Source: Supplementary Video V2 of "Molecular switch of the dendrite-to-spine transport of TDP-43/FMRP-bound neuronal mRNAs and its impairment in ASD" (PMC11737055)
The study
The authors image messenger RNA in dendrites and spines of cultured mouse hippocampal neurons, and test how activating group 1 metabotropic glutamate receptors affects its transport and translation.

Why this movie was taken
It is part of a live-imaging comparison of mock-treated neurons with neurons given the receptor agonist DHPG for about 1 min. This file is probably the DHPG one, judged from file order and clock; the frames do not state the treatment. Neurons (14 days in vitro) carry the TRICK reporter: an RNA with the Rac1 3′ UTR, bound by PCP-GFP (green) in its coding sequence and MCP-RFP (red) in its untranslated region. Translation removes the green protein, so yellow or green granules are scored as untranslating and red as translating. Single panel; spinning-disc confocal. White lines mark dendrite and spine boundaries, drawn from DIC images. The clock appears to be min:s, 0:06 to 2:06 in the frames seen. Scale bar 5 µm.

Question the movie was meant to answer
How do the reporter granules behave in the dendrite and spines, and does their colour change, when and where?

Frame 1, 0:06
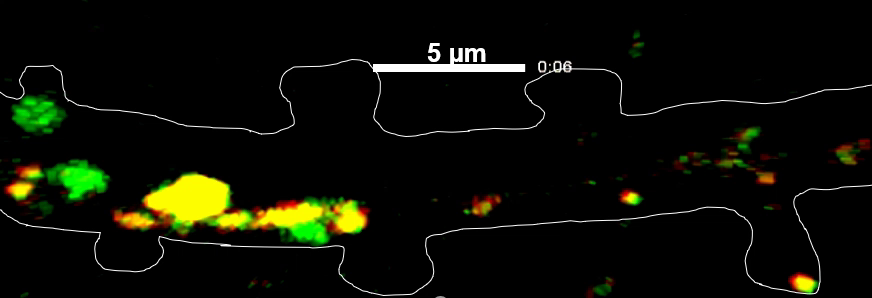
This is a stretch of dendritic shaft with several short spines, the postsynaptic compartments that receive excitatory input. Neurons ship mRNAs into dendrites in protein-RNA granules, largely along microtubules and usually kept silent, so that synapses can make protein locally. The Rac1 3′ UTR presumably gives the reporter this routing; Rac1 itself regulates spine actin. The first ribosome to cross the coding sequence strips off PCP-GFP, while MCP-RFP stays on the untranslated region. DHPG activates group 1 mGluRs, which in other work signal through Gq, ERK and mTOR to raise local translation. The test is whether granules move, enter spines or lose PCP-GFP.

At 0:06 most of the reporter appears untranslating. Both coat proteins overlap in a large shaft cluster nearly 3 µm long and in the adjoining chain near two spine bases; this is probably many granules together, and saturation could hide partial PCP-GFP loss. One spine already holds a double-labelled granule at its tip, and a second, smaller double-labelled granule lies in the shaft about 1 µm outside that spine's neck. The other outlined spines look empty or nearly so. Three diffuse PCP-GFP patches, at the base of the end spine, in the shaft beside it and under the chain, have little or no MCP-RFP; they score as untranslating, but could be unbound or aggregated coat protein. RFP-rich fringes may reflect channel offset or motion, so they are weak evidence of translation.

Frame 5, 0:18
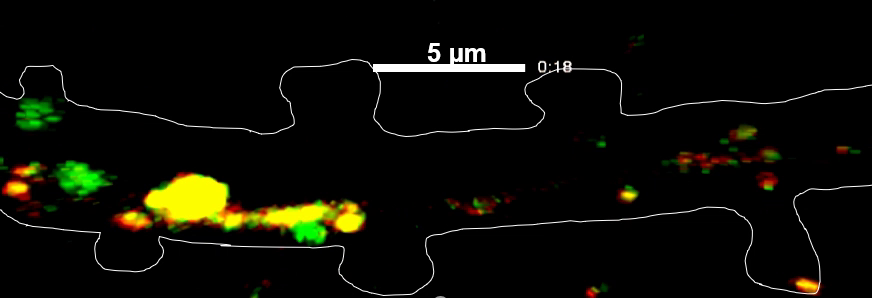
The larger granules stay parked and mostly untranslating over these 12 s. In other neurons motor-driven runs often reach 1 µm/s or more, enough to cross much of this stretch, yet about half of dendritic mRNA granules stay put over a minute (PMC6639396). Here the shaft cluster, its chain and the small double-labelled granule farther along barely shift. They are probably docked or caged in crowded cytoplasm, and no granule clearly enters or leaves a spine.

The granule in the spine also remains at the tip, probably held near the synapse. Its PCP-GFP looks slightly weaker relative to MCP-RFP, but the balance wavers between frames, so this is at most a hint of translation starting. The granule outside that spine's neck also stays near its place and clearly carries both coats, most strongly at 0:12 and 0:15, so it starts out looking untranslating. The faint distal granules change colour erratically; specks outside the dendrite flicker similarly, so I would not score those changes.

All three PCP-GFP patches, including the one at the end spine, dim by roughly a fifth to two fifths without MCP-RFP emerging. That fits bleaching or coat-protein dispersal better than ribosomes stripping it from reporter RNA.

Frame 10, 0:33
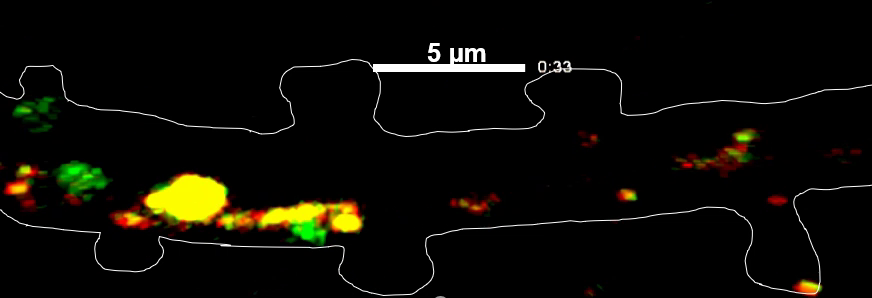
A small RNA granule in the shaft now gives the movie's first good candidate for both movement and translation. From 0:18 it creeps about 0.7 µm toward the neck of the occupied spine, roughly 0.05 µm/s, which suits diffusion or a brief, hindered pull better than a sustained motor run. It carried both coats at 0:18; its PCP-GFP then shrinks to a trace by 0:30 and is undetectable at 0:33, while MCP-RFP is still clear. A ribosome crossing the coding sequence would do this. Its neighbours in the shaft keep about the same coat balance over the same 15 s, so bleaching alone is unlikely. The granule dims on the way, at 0:27, so a second granule taking its place or a focus change is not excluded, and one clean frame is no proof. It has not entered the spine.

The main stores stay docked and untranslating: the shaft cluster and its chain keep both coat proteins and their positions. The spine-tip granule is still held there, and its PCP-GFP recovers between frames and remains visible at 0:33. That weakens the earlier hint of translation, because a ribosome's removal of PCP-GFP should last rather than reverse within seconds.

The PCP-GFP patches keep fading without MCP-RFP emerging, still favouring bleaching or dispersal.

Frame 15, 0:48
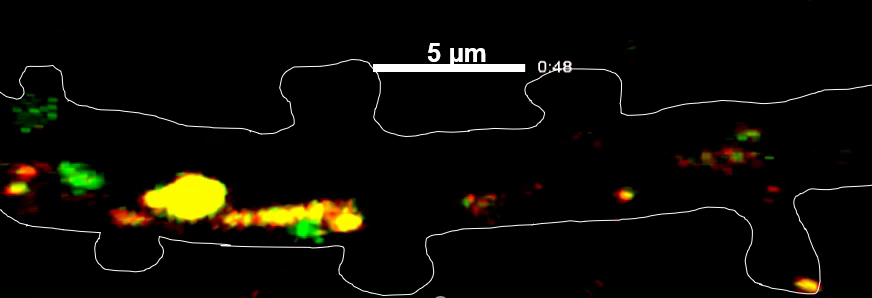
The granule near the occupied spine's neck reaches the mouth of the neck at 0:36 but does not go in. By 0:39 it is about 0.6 µm back in the shaft, and it stays there to 0:48, so it is probably jittering within a confined zone rather than being hauled inward. It is bright in MCP-RFP at 0:36 with almost no PCP-GFP, and the PCP-GFP does not come back onto it through 0:48. That supports lasting coat loss, as translation predicts, while neighbouring shaft granules still show both coats. It is dim after 0:36, which limits the test. A small PCP-GFP speck at the neck mouth at 0:39 could be a separate particle, or this granule caught moving between the two channel exposures.

The rest of the reporter RNA stays stored: the shaft cluster, its chain and the spine-tip granule keep both coat proteins and their places through 0:48. That need not mean receptor signalling has failed. In other mammalian cells ribosomes start a few times per minute and read about 2 to 6 codons per second (PMC13090027), so stripping could take tens of seconds or more after signalling has triggered initiation.

A granule beside the cluster, near a small spine's base, stays MCP-RFP-rich with some PCP-GFP. It could mix translating and silent RNAs, but its balance wavers without a lasting shift. The PCP-GFP patches go on fading overall, with flicker, while MCP-RFP holds steady, as bleaching of GFP would give.

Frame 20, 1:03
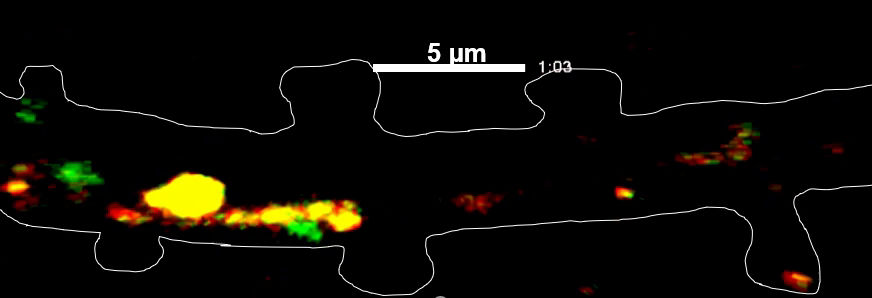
The reporter RNA remains stored in the shaft: the large cluster keeps both coat proteins and its position for these 15 s. No granule clearly enters or leaves a spine, so anchoring probably still outweighs motor transport.

The granule outside the occupied spine's neck stays within about 0.5 µm and remains MCP-RFP-only, bright enough to judge from 0:51 to 0:57 and barely visible at 1:03. Its coat loss has therefore lasted about 20 s, longer than the reversals elsewhere, which keeps it the best translation candidate.

The spine-tip granule looks MCP-RFP-rich at 0:57, regains PCP-GFP at 1:00, then looks MCP-RFP-rich again at 1:03, about 0.3 µm from its usual place. Fast re-coating of an RNA between ribosomes is conceivable, but the small distal shaft granule alternates just as quickly, so small moves between the two channel exposures, or noise, are likelier than translation.

Other candidates are weak. A faint granule in the shaft just past the chain loses most of its trace PCP-GFP by 1:03, and MCP-RFP shows more clearly from 0:54 at the edge of the shaft's PCP-GFP patch. That patch fades steadily without being replaced by MCP-RFP, so the signal probably marks a neighbouring granule rather than RNA being stripped there.

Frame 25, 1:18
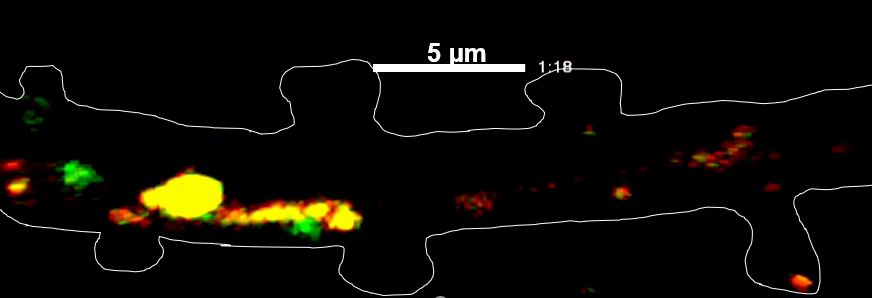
The docked spine-tip granule may now be losing PCP-GFP. It shows clear PCP-GFP at 1:06 and 1:09, then stays MCP-RFP-rich from 1:12 to 1:18, its steadiest such stretch so far. Some PCP-GFP remains, so it could hold a mixture of translating and silent RNAs. Six seconds is still too short to exclude the earlier flicker.

The granule outside that spine's neck has a longer record: it stays in place and essentially MCP-RFP-only through 1:18, about 45 s after its PCP-GFP was lost. It is faint, and gradual bleaching of PCP-GFP across the dendrite makes any small remnant harder to see as time passes, so its early, fast loss counts for more than its persistence.

At the shaft end near the PCP-GFP patch, one of two neighbouring granules also turns mostly MCP-RFP from 1:06, while its brighter partner keeps both coats. That argues against a sudden field-wide colour shift, but PCP-GFP reappears in or beside it at 1:15, so translation is only possible.

Both candidates from 1:03 fail: the faint granule past the chain regains a little PCP-GFP, and the MCP-RFP beside the patch breaks up. The main stores remain docked and double-labelled.

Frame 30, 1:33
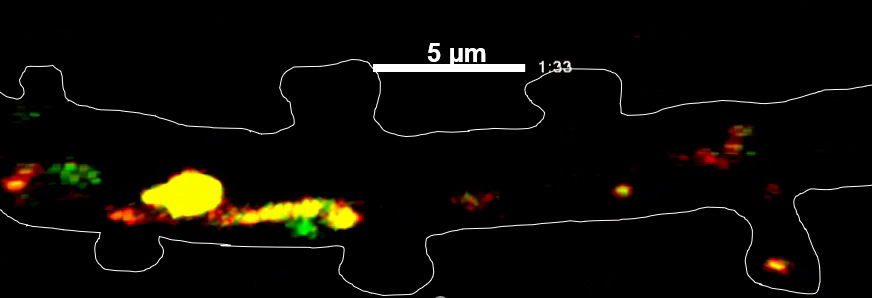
The RNA granule in the occupied spine has come loose from its site at the tip. It shifts about 1 µm toward the neck and across the head, mostly between 1:18 and 1:24 (roughly 0.15 µm/s), then stays put to 1:33, still inside the spine. The shaft granules hold their places, so this is not whole-field drift. A released tether followed by recapture is plausible, through diffusion or actin and myosin, as spines contain few microtubules. Because the outline is fixed, movement of the spine head itself could also carry the granule.

This weakens the translation reading at 1:18: the granule looks dim and MCP-RFP-rich while moving, with least PCP-GFP at 1:24, but PCP-GFP returns from 1:27 to 1:33. Motion or noise explains that better than lasting coat removal.

The granule outside the neck stays near its place and essentially MCP-RFP-only, now about a minute since its PCP-GFP was lost, and it does not enter. Its neighbours in the shaft are also slowly turning MCP-RFP-rich, as bleaching of PCP-GFP would cause, so its present colour separates it from them less than its early loss did. The shaft stores remain docked and double-labelled.

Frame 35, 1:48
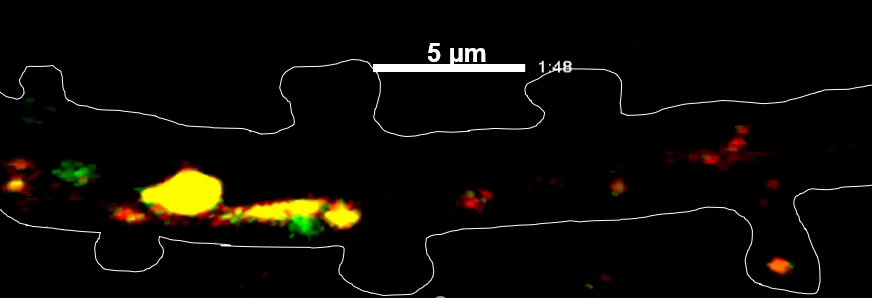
The displaced spine granule now seems recaptured: it stays within about 0.2 µm of its new site in the head for these 15 s, which suits renewed anchoring better than free diffusion. It keeps both coat proteins throughout. PCP-GFP is brighter at 1:45 and weaker at 1:48, but the 1:48 balance matches that at 1:39, so its RNA still looks like a mostly untranslating or mixed store with the usual flicker, not a new switch.

The small distal shaft granule dims in both channels at 1:45 and is only partly back at 1:48, as a brief move out of focus would give. The faint granules beyond it almost lose PCP-GFP at 1:45 and 1:48. Receptor signalling could recruit ribosomes at several sites, but their PCP-GFP has been fading since the start alongside the patches that carry little MCP-RFP, so bleaching plus fluctuation is likelier than translation. The test is whether the loss lasts.

The granule outside the neck remains MCP-RFP-only and excluded: it jitters by up to about 0.5 µm, nearly vanishes at 1:45 and is back in the shaft at 1:48. The main stores stay docked and double-labelled.

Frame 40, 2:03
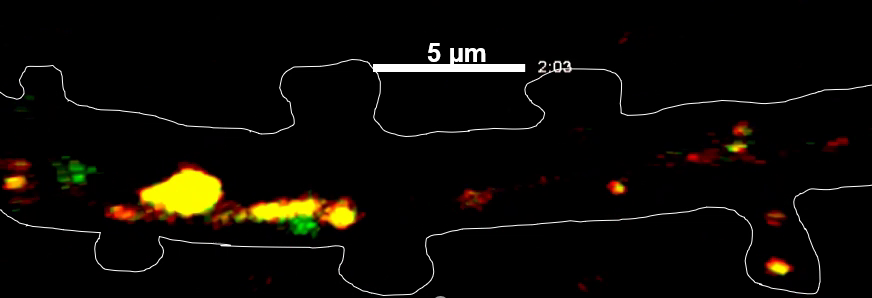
A faint RNA granule now appears to enter the neck of the occupied spine, the movie's best candidate for delivery from the shaft. The MCP-RFP-rich signal that lingered outside is in the shaft at 1:48, only a few weak specks at 1:51, and at the neck mouth by 1:54. It then stays visible, brightens and advances about 0.5 µm, lying within the neck from 2:00 to 2:03. If it is the same granule, it covered about 1.1 µm at roughly 0.07 µm/s, which suits hindered diffusion or actin-myosin pulling better than a fast microtubule run. The weak frame leaves its identity uncertain.

Its coat state would score as translating: MCP-RFP dominates. But thin traces of PCP-GFP show on it at 1:57 and 2:03, now that it is brighter, so some RNA may keep its coat or the earlier absence may have been partly dimness.

The granule in the spine head shows stronger PCP-GFP through 2:03 while staying anchored, and the small distal shaft granule is clearly double-labelled again, so the dip at 1:48 was a fluctuation. The MCP-RFP-rich granule at the shaft end regains some PCP-GFP at 1:57, weakening that candidate too. The main stores remain docked and untranslating.

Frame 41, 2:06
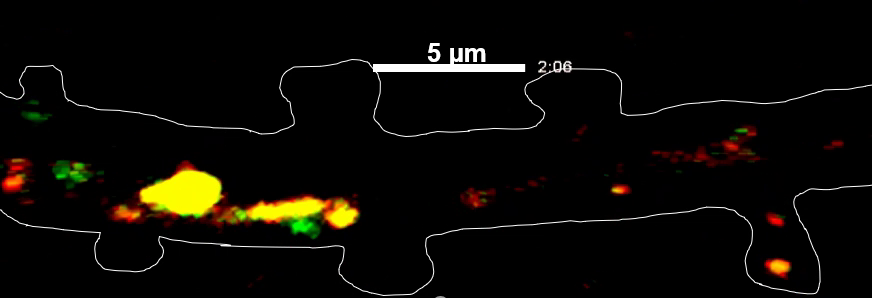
The faint RNA granule stays in the occupied spine's neck, which strengthens the case for entry but shows no further advance toward the head. Its MCP-RFP is bright at 2:06 with hardly any PCP-GFP, as expected of translating RNA; shaft and spine-head granules of similar MCP-RFP brightness keep much more. If it is the granule followed since 0:06, it began with both coats and lost PCP-GFP between 0:18 and 0:33, outside the neck, before it entered. The dim stretches in that record, and the PCP-GFP traces at 1:57 and 2:03, keep this probable at best. The granule in the head stays anchored about 1.5 µm deeper and keeps both coats, so the two have not merged.

The brighter granule at the shaft end loses much of its PCP-GFP in this one step, but earlier losses here reversed, and no later frame tests this one. PCP-GFP beneath the end spine flickers up without MCP-RFP, to a small part of its starting level, so it still need not mark reporter RNA.

The movie ends with the main stores docked and untranslating. Over two minutes, the neuron shows one probable spine entry, one shift within a spine, and one small granule that may have switched to translation. Slower initiation, or partial coat loss hidden within saturated clusters, remains possible elsewhere.

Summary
Neurons send mRNAs into dendrites in mostly silent granules, so that synapses can make protein locally. In this reporter, the first ribosome strips PCP-GFP from the coding sequence, while MCP-RFP stays on the Rac1 untranslated region. From 0:06 to 2:06 most of the reporter RNA stays docked in the shaft with both coats: the large cluster and its chain hardly move, apart from a slow 0.3 µm drift of the whole dendrite. Anchoring or crowding probably outweighs motor transport here. The traffic seen involves one spine. Its resident granule sits at the tip until 1:18, shifts about 1 µm within the head by 1:24, then holds its new site, as if released and recaptured. A small granule outside the same spine's neck starts with both coats, loses PCP-GFP between 0:18 and 0:33, lingers there essentially MCP-RFP-only, reaches the neck mouth by 1:54 and lies in the neck at 2:06. Other small granules repeatedly lose and regain PCP-GFP, which a ribosome's lasting removal should not produce, and PCP-GFP fades throughout the dendrite while MCP-RFP holds nearly steady, as bleaching would.

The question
The movie answers partly. For movement, the shaft stores stay docked (compare 0:06 and 2:06), one granule relocates within its spine (1:18 to 1:24), and one probably enters that spine (1:51 to 2:06), though dim frames leave its identity uncertain. For translation, that entering granule is the one candidate for a switch: clearly double-labelled at 0:12, PCP-GFP-free at 0:33, while its shaft neighbours kept their coat balance. It stays nearly PCP-GFP-free for over a minute, but thin traces at 1:57 and 2:03, its dimness and the general bleaching keep it unproven. The loss occurred in the shaft, before entry. The granule in the spine head turns MCP-RFP-rich at 1:12 to 1:24, but regains PCP-GFP and keeps both coats at 2:06. Saturated clusters could hide partial loss. The frames do not confirm DHPG, so one dendrite cannot show its effect.

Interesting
1. The spine that already held RNA is the one that probably received more, after its resident granule moved; the others stay empty or nearly so. Synaptic activity or actin remodelling might favour capture there. Low confidence, with one event and a fixed outline. Test: image many spines with membrane and actin markers, with and without actin or myosin inhibitors.

2. Three PCP-GFP patches have little or no MCP-RFP and fade steadily, the one at the end spine to under a tenth of its starting signal. They may be aggregated or trapped coat protein rather than silent RNA, and would inflate untranslating counts. Similar patches and a similar PCP-GFP decline appear in a companion movie of another dendrite, so bleaching is the likely cause and could push small granules toward a translating score. Presence and fading fairly sure. Test: express PCP-GFP without reporter, and correct scores for bleaching.

3. The neck granule seems to lose its PCP-GFP just outside the spine and to enter afterwards. If real, the mRNA was already being translated when delivered, or translation began where it waited. Low to moderate confidence, one granule. Test: longer unsaturated imaging with faster channel switching, with mock, translation-inhibitor and non-translatable reporter controls.

